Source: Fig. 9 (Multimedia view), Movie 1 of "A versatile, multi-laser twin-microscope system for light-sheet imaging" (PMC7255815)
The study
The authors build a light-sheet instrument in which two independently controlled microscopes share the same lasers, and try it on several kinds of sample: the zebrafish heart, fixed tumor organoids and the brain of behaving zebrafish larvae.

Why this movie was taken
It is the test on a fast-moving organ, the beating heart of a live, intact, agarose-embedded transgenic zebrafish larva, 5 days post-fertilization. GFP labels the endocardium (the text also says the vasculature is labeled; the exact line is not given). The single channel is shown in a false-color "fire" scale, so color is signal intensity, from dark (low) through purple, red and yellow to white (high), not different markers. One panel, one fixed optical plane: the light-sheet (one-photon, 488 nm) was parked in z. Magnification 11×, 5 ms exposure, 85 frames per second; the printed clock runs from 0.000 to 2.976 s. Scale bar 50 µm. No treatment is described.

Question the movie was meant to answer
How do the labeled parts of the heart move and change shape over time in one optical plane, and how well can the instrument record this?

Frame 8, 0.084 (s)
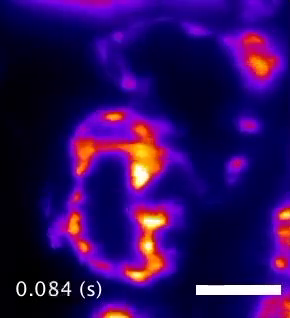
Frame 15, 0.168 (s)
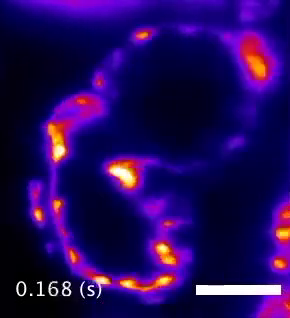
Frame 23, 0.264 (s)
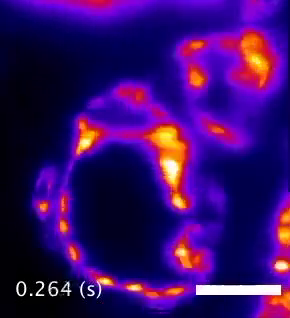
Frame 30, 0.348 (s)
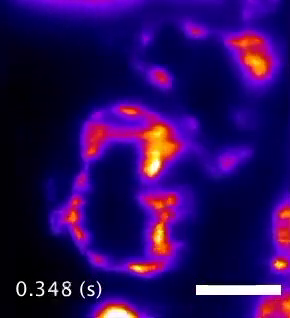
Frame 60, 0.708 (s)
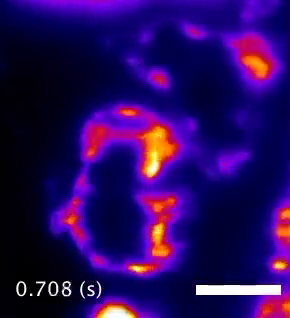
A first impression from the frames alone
The atrioventricular channel opens while the ventricle is still at its narrow end-systolic width; the ventricle waits, then fills almost together with atrial collapse. Seen: the ventricle holds a narrow width from about 0.41 to 0.49 s, and the channel is present by 0.480 s (in the first beat by 0.120 s). Around frames 43, 71, 100, 220 and 249 both lumens are joined, the atrium is full and the ventricle is still slender. Widening then takes about 70 ms, close to atrial shrinkage. Inference: relaxation opens the orifice but gives little immediate recoil, so atrial contraction supplies most of the filling. At about 170 beats per minute there is almost no rest at full size; the rest is at small size instead. Known: larval filling has been reported as mainly atrial. A pause with the valve apparently open is harder to explain and could be a brief pressure-equalized state, or rotation of the orifice into the plane.

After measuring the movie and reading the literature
Heart passage appears just before the ventricle fills
In all 9 visible openings in one optical slice of one young zebrafish heart, the passage between the two chambers appeared while the ventricle was still narrow, usually two frames (about 24 ms) before it swelled as the atrium collapsed; one slice cannot show whether the valve truly opened then or merely swung into view.

What would decide the meaning of this event cannot be measured here: chamber volume, flow through the orifice, and the state of the valve outside the plane. What follows concerns one slice of one heart.

The sequence the first reader described is there. Once per beat the two lumens become continuous while the ventricle is still slender, in 9 of 9 openings (frames 12, 41, 71, 101, 130, 160, 189, 219, 248). Five definitions of opening agree within one frame, and the movie is not spliced.

The pause is shorter than it first looks. The ventricle is narrowest, about 23 um, six frames before the channel appears, sits near 26 um until it appears, and then widens to about 60 um within five frames. In the eight complete beats, clear widening begins one frame after the opening in one beat, two frames in six and three frames in one; other thresholds shift this only slightly. So the wait with an apparent open channel is 12-35 ms, near the sampling limit. A leakier area measure gave only 2-12 ms. Most of the 60-80 ms narrow plateau comes before the channel is seen.

Ventricular widening and atrial shrinkage start within one frame of each other in 8 of 8 beats, which confirms 'almost together'. But the ventricle starts first in 4 of 8, never second, and reaches its half-change about 11 ms earlier in 8 of 8. Filling driven by the atrium is an ordinary expectation, not something this movie shows.

The plane is fixed and the heart moves. The bright wedge at the AV junction travels about 16 um and then about 33 um back; fluorescence in the ventricular region falls about 20%; and the ventricular section grows 13% while the channel still looks closed. The light sheet is about 10 um thick. On the other side, the bridge parts between recognizable edges, and in-plane warping explains most of the change at opening. Real opening and swinging into view both remain possible; low recoil and pressure equalization are untested.

The source paper shows this heart in Fig. 8 and Fig. 9 and analyzes no filling or valve timing. The nearest paper I opened, PMC2773122, already names suction and atrial filling waves in zebrafish. PMC5679653 found nearly normal timing of ventricular volume in a mutant with weak atrial contraction, though with smaller output, which warns against making the atrium the sole driver. What is left is a measured order and lag in one heart: a modest case of a known kind.

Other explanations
(1) The orifice rotates or slides into the plane, so the opening time is mainly a section effect: about 0.3. For: the wedge moves about 16 um one way, then about 33 um back; ventricular-box intensity falls about 20% from -4 to +2 and bottom-edge tissue vanishes (41 to 10), while a static region changes about 10%; light sheet about 10 um thick and heart motion of tens of micrometers per the paper. Against: the gap grows between a retreating cap and a sharp wedge rather than simply fading; smooth in-plane warping absorbs about three quarters of the frame-to-frame change around the opening (residual 0.058-0.071 against raw 0.24-0.28 for -2 to +1), no worse there than during filling (0.12-0.14). That test cannot exclude through-plane motion.
(2) Genuine pressure-equalized wait with the valve open: about 0.12. For: 1-3 frames without widening. Against: short, close to the sampling limit, no flow or volume.
(3) Valve already open outside the plane with slow filling during the plateau: about 0.1 (may coexist with 1). For: 13% pre-channel growth. Against: fixed-row width is flat from -4 to 0.
(4) Clipping or threshold artefact: less than 0.05; three width thresholds and five opening criteria agree within one frame for most beats.

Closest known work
Nearest: PMC2773122 (opened, passages). Zebrafish embryos; names an E wave (ventricular suction) and an A wave (atrial contraction), and says slowing the heart lengthens the gap between their onsets. Same: two-part filling and its timing. Differs: earlier stages, blood-flow direction, no in-plane channel-versus-width timing. Left as new: only the measured order and 1-3 frame lag in one 5-dpf slice. It implies some early suction, which neither appears nor can be excluded here.
PMC5679653 (opened, passages): 4D light-sheet ventricular volumes; the weak-atrium mutant's volume curve stays nearly in phase with wild type, with smaller stroke volume and ejection fraction. Valve opening is set from the sign of volume change, so an open-valve pause is excluded by assumption. It speaks against atrial contraction alone setting the timing.
PMC8779957 (opened, passages): AV-junction flow-field diameter over the cycle at 56 hpf; not compared with ventricular width in the passages read.
PMC6831700 (opened, passages): forward, no-flow and reverse fractions at the AV canal at 4 dpf; no chamber width.
PMC4894956 (opened, passages): functional leaflets by 5 dpf.
PMC5946799 (opened, passages): 3D+time flow at about 3 dpf, valves not yet formed.
PMC8794269, PMC7912127, PMC3790852, PMC11118826: opened, passages; no match.
PMC4161048: seen in a search list only, not opened.

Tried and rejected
Whole-lumen radial area across the opening: artificially drops at frames 42-43 because the open channel is bridged by interpolation; used only before opening. Connected lower-lumen area: jumps when the gap beside the right-hand trabeculae joins the lumen, giving a 10% rise only 2-12 ms after opening. Taken at face value that speaks for almost no wait; the fixed-row widths do not share the leak and give 1-3 frames. Its 41-89 ms rise times are unreliable. Atrial outline: invalid after collapse. Integrated intensity and dense-flow residual as tests of through-plane motion: they point in opposite directions and neither is decisive. Searches for larval filling and chamber timing gave no direct match.

